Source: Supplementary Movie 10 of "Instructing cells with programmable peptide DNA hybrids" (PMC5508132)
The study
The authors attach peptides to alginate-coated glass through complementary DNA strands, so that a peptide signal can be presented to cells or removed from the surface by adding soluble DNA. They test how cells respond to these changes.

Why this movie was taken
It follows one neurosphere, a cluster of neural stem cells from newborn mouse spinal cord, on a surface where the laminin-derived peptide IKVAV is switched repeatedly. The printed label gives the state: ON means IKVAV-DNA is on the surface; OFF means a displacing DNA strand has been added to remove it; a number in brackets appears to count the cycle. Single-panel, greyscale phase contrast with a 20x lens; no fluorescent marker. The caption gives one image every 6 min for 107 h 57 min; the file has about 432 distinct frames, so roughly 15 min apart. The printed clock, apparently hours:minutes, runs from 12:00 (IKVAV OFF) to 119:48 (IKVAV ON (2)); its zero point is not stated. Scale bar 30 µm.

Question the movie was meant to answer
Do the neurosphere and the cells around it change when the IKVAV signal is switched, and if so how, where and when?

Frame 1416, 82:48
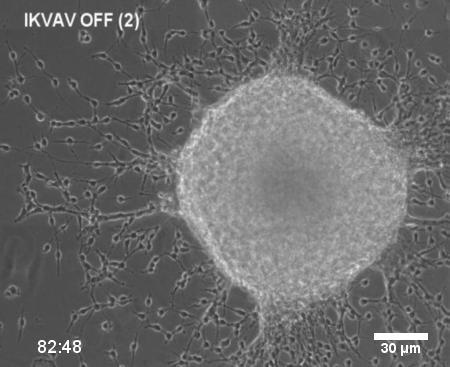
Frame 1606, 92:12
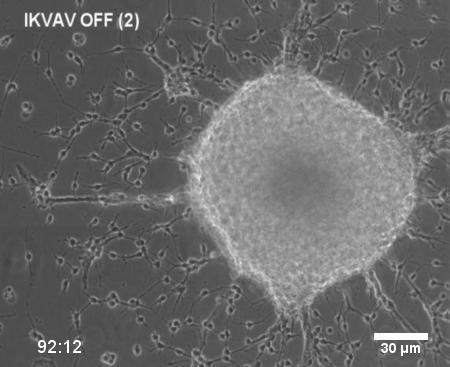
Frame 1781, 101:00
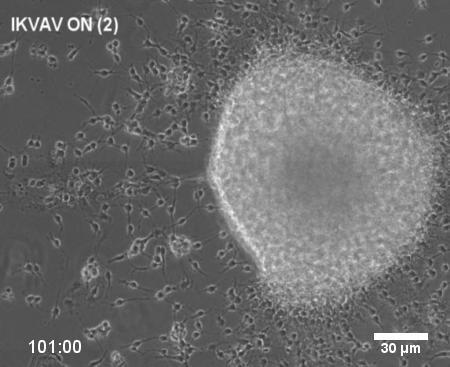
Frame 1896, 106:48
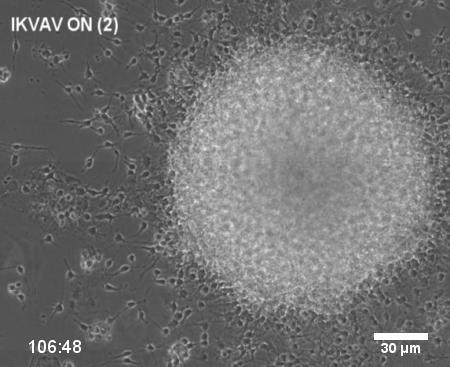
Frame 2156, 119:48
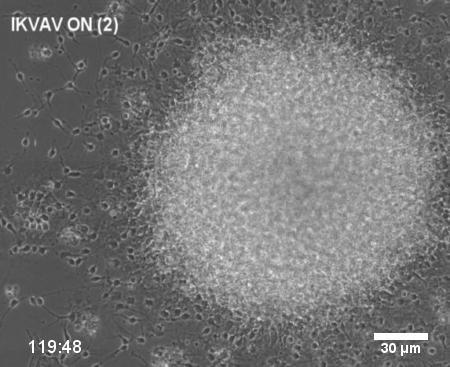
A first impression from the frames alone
Under restored IKVAV one flank keeps receding for about 5 h, then abruptly switches to spreading. From about 96:36 to 101:24 this flank stays steep, bright-rimmed and smooth and recedes about 10 µm, while the rest of the rim grows a dense fringe on the same restored surface. It then turns outward around 101:36, first in its upper part, and the ragged front extends downward until the concavity has filled by 104:00. The advance is fastest at first (about 5 µm/h) and then slows. A slow, uniform rise in adhesion would not obviously give a long delay followed by a fast switch that spreads along the rim. Inference: re-adhesion is limited by nucleation. An overhanging, taut rim cannot touch the glass until a few cells grip at its border with the spread fringe, and contact then zips along the edge. The turn begins while the last tether is still attached, so release of that tether is not a simple trigger.

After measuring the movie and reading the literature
A cell ball's late side flips to spreading
When the sticky signal was restored, most of one neural cell ball's edge began advancing within about 3 to 6 hours, but one smooth side pulled back until about 7 hours, then turned outward, starting at its two ends while its middle turned almost all at once.

Untested first: nobody imaged where this rim touched the glass, its tension, or the peptide beneath it, so the cause stays open.

What is seen, in one neurosphere: after the second return of IKVAV, most of the rim waits, frays into a fringe and advances by about 3-6 h. The left flank stays smooth and bright, recedes 9-12 µm over its middle, turns at about 101 h (nearly 7 h after the switch), advances at about 8 µm/h, then slows to about 2 µm/h. No cut, stage jump or focus event coincides, and the order survives four segmentation settings. About a third of the mid-flank recession is the whole body sliding right, a slide that reverses as the flank turns.

Zipping fits only in part. The bright rim shrinks from both ends, not just from above. But the central 67 µm turned within about 0.8 h, and moved outward about an hour before losing its halo, more like a wall drawn out together than cells attaching one after another. Cells beside the flank had processes on the glass (by eye), which argues weakly against missing peptide.

Sister Movies 12 and 13 also wait about 5-7 h, so much of the delay belongs to the whole sphere. Each has a late flank that converts (2 of 2), but with little prior recession (1.9-4.6 µm); two-ended halo loss is clear in one and ambiguous in the other. Each also has one concave flank that never converts despite spread rim on both sides, leaving a lasting hollow. So two of five late flanks contradict the idea that a spread border is enough. FGF-2 was switched off at the same step there, a confound. Starting halo predicted lateness in two of three movies and failed in Movie 13; curvature barely predicted it anywhere. This sphere's own first ON did not show recession followed by a switch.

The best account, at about even odds, is delayed wetting of a cohesive aggregate whose taut, contracted rim re-adheres last. Nucleation-limited zipping is possible but not demonstrated. Side-view or interference imaging would decide.

The paper reports only migration out and back, without sectors or time courses; Supplementary Fig. 19d shows one hollow without remark. The nearest opened work, on spheroid wetting, already shows delayed wetting at first attachment. What remains new is modest: after a switch, a detached rim sector can convert late or persist as a hollow.

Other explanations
1) Slow whole-sphere response plus local variation, about 20%. For: most rim waits 3-6 h here and about 5-7 h in Movies 12 and 13, so the flank's own excess is only 2-3 h. Against: the flank recedes first, then moves faster than the rest.
2) Whole-body tug-of-war, about 10% as main cause. For: interior moved right 3.7 µm and reversed at about 101 h, when the flank turned. Against: it is about a third of the recession in the middle (two thirds at row 115), and subtracting it keeps the order.
3) Late local IKVAV return, about 10%. For: peptide not imaged; DNA-IKVAV is added to cultures already holding cells. Against: neighbouring cells already extended, judged by eye only.
4) Curvature-dependent edge mode, about 5% here: fits the never-closing concave flanks qualitatively; curvature did not predict timing, no actin imaged.
5) Artefact (focus, stage, splice, threshold), under 3%.
6) Last-tether release as trigger: the turn precedes its disappearance; weakening of the tether before that is untested.

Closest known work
Nearest opened: PMC12442610 (passages): breast-cancer spheroids wet a substrate; controls reach linear spreading late, contact angle falls, sparse ligand hinders and laminin-rich substrate delays wetting. Same: delayed active wetting of a cohesive aggregate. Differs: first attachment, not re-adhesion after a switch; no receding flank or travelling onset in the passages read.
PMC12527913 (opened, passages): epithelial convex edges crawl, concave edges move by purse-string. Differs: flat monolayer gaps.
PMC5508132 (opened; source): same movie, event not described.
PMC4309897 (abstract only): epithelial closure over non-adherent gaps by edge contractility. PMC11908352 (abstract only): active wetting in epithelial cells.
Left as new: one rim sector receding then converting after adhesion is restored, with lasting hollows in two sister movies. The index missed classic aggregate-wetting and running-spheroid papers, so absence there is weak evidence.

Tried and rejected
Focus or stage jump. Threshold or blur effect. Recession as pure body translation (3.7 µm of 5.6-12.2). Curvature as predictor of delay: weak or absent. One-way downward zipper: onset comes from both ends and the middle turns almost together. Spread border as sufficient: contradicted by 2 flanks that never close. Limits: background-patch drift unreliable because cells move there; Movie 12 angles of about 215-245 deg are disturbed by the printed label and frame edge; ON(2) at frame 1649 in Movie 12 is assumed from its sister movies and labels, as its frame differences did not isolate the switch; halo reading at first ON is noisy on the fringed side, where rim radius fell at many angles. Single-cell attachment beside the flank was not quantified.

